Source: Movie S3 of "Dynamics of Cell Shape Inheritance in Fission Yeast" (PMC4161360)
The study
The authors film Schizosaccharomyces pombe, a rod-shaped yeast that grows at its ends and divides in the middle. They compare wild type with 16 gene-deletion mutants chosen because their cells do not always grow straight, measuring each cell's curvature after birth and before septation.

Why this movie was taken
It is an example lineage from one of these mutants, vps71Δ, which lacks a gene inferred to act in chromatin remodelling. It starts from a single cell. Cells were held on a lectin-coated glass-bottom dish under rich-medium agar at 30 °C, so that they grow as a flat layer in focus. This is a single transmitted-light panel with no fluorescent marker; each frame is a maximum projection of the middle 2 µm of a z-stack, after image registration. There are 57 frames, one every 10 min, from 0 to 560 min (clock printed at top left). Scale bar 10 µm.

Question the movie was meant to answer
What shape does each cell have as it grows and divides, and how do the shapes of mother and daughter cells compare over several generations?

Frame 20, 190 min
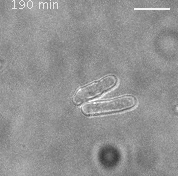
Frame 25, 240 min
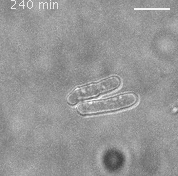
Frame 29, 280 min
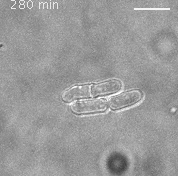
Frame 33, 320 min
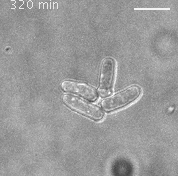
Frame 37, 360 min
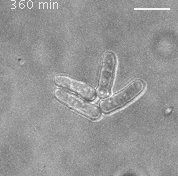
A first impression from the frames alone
One bend seems to be passed to a single daughter at each of two divisions. Seen: a shoulder near the shorter sister's new end is faint at 190 min and turns up to about 20 degrees off axis by 240 min. Both later septa leave the bent region wholly in one daughter, while the sibling is born straight or nearly so. A bend in about the same place and on the same side is seen at 460 min, and a shoulder remains in one cell at 480 min. Known: lateral wall away from growing tips is little remodelled. Inference: the wall acts as a local shape memory, so a lineage average of curvature would hide inheritance that is all-or-none for each daughter.

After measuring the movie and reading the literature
A yeast bend stays in one daughter's wall
In one lineage of a curved yeast mutant, a kink in the cell outline ended up in a single daughter at both divisions followed, staying roughly 5–6 µm from the same cell end, but it became undetectable in between and the sisters were not clearly straight; the paper already showed, with wall labels in other mutants, that bent wall is passed on this way.

The decisive test, marking the wall, cannot be run on this movie, and the repeat that I could measure in another movie did not support unequal inheritance. What follows concerns one kink in one lineage over two divisions.

Fission yeast adds wall at its tips and leaves the side wall nearly untouched, so misdirected growth should be frozen in and handed on. The first reader saw this in a vps71Δ lineage.

Seen: the blunt new end of the shorter first-generation cell grows out off-axis and leaves a shoulder, about 23° at 240 min by edge fit, in line with the reader's 20°, and 35° (22–49) by hand at frame 29. The septum leaves the shoulder in one daughter at both divisions (2 of 2). The kink then lies 4.8–6.4 µm from the same pole to the end of the movie, although the cell inheriting it grows from 9.4 to 15.9 µm. This fits the same wall being carried along, though two of the position intervals do not overlap.

Against the reader's version: the kink is not visible throughout. It is undetectable at frames 37–43 and returns to 33° between frames 46 and 47, as the cell septates and its neighbour splits. Contact, roll about the long axis, a hinge at the septum, or true straightening and a fresh bend cannot be separated in 2D. Nor are the sisters shown to be straight: birth curvature intervals overlap at the first division, the second sister is unresolved at birth (0.007–0.042 depending on tracing), and it is curved at 560 min (0.044). The kink goes to one daughter; all-or-none curvature is not supported.

Five other movies were opened and one cell measured. In mss116Δ a kinked daughter (0.033) did not differ from its sister (0.046) and its own daughter was not measurably bent. Wild type was not measured, so no link to vps71 is claimed. The authors' tip1Δ table does list unequal sisters.

The explanation is the source paper's own: Qdot-labelled curved wall is passed on 'practically unaltered' in tea1Δ and mal3Δ (Fig. 2C), inherited outlines stay fixed (Fig. S4), and both daughters are scored at every division, so averaging does not hide inheritance.

Left over is a weak lead: a kinked cell may look straight (0.003) against a neighbour and its daughter look bent at birth (0.083). It rests on one cell; 3D outlines of touching and isolated cells would decide it.

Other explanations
1) New hinge or asymmetric opening at the second septum, so that the 460 min bend is not the old one. For: it appears in one frame at septation; the old kink was undetectable at frames 37–43; the lower concave corner lies near the septum; granddaughter curvature is only 0.024 at frame 47. Against: the upper kink is about 13 px (3.6 µm) from the septum, near the old distance from the pole, and a kink on the same side remains at frames 55–57. About 0.2 as sole cause.
2) Roll about the long axis hides the bend at frames 37–46. For: a 2 µm maximum projection cannot exclude it and the cell looks brighter then. Against: a shoulder stays faintly visible on the same edge; the authors call rotations exceptional. About 0.3 for the flattening; compatible with wall inheritance.
3) Real straightening by growth, then a fresh bend at a similar place. About 0.15–0.2.
4) Tracing noise: birth-length curvature error is about ±0.035, larger than the paper's 0.028 threshold, so both sister contrasts could be noise.
5) Neighbour pressure rather than the mutation: not excluded; no measured wild-type control, nothing ties it to vps71.
(1–5 concern different parts and are not exclusive.)

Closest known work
PMC4161360 (opened; the source) is the nearest: same phenomenon, demonstrated with wall label in tea1Δ and mal3Δ. Left as new: only one vps71Δ example, without label, and an undetectable-then-returning kink that is not explained.
PMC3879274 (passages opened): E. coli filaments bent by flow recover when not growing and only partly when growing. Similar to the contact-flattening idea; differs in organism and load, and here the grown bend would be the rest shape.
PMC3798282 and PMC7538417 (search results only; not opened): tip-growth shape model; 3D cell reconstruction.

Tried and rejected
Unconstrained chord-based edge tracing jumped to neighbouring walls and halos. Edge refinement was poor at frames 49–57 and on BR40 and BR46; its values are reported but hand points are preferred. mss116Δ tested as a repeat: no sister contrast, no measurable second pass. No blind or second-operator tracing was done, and no wild-type or other-mutant count. Searches for elastic straightening in yeast found nothing direct; these are keyword searches of openly licensed abstracts only.

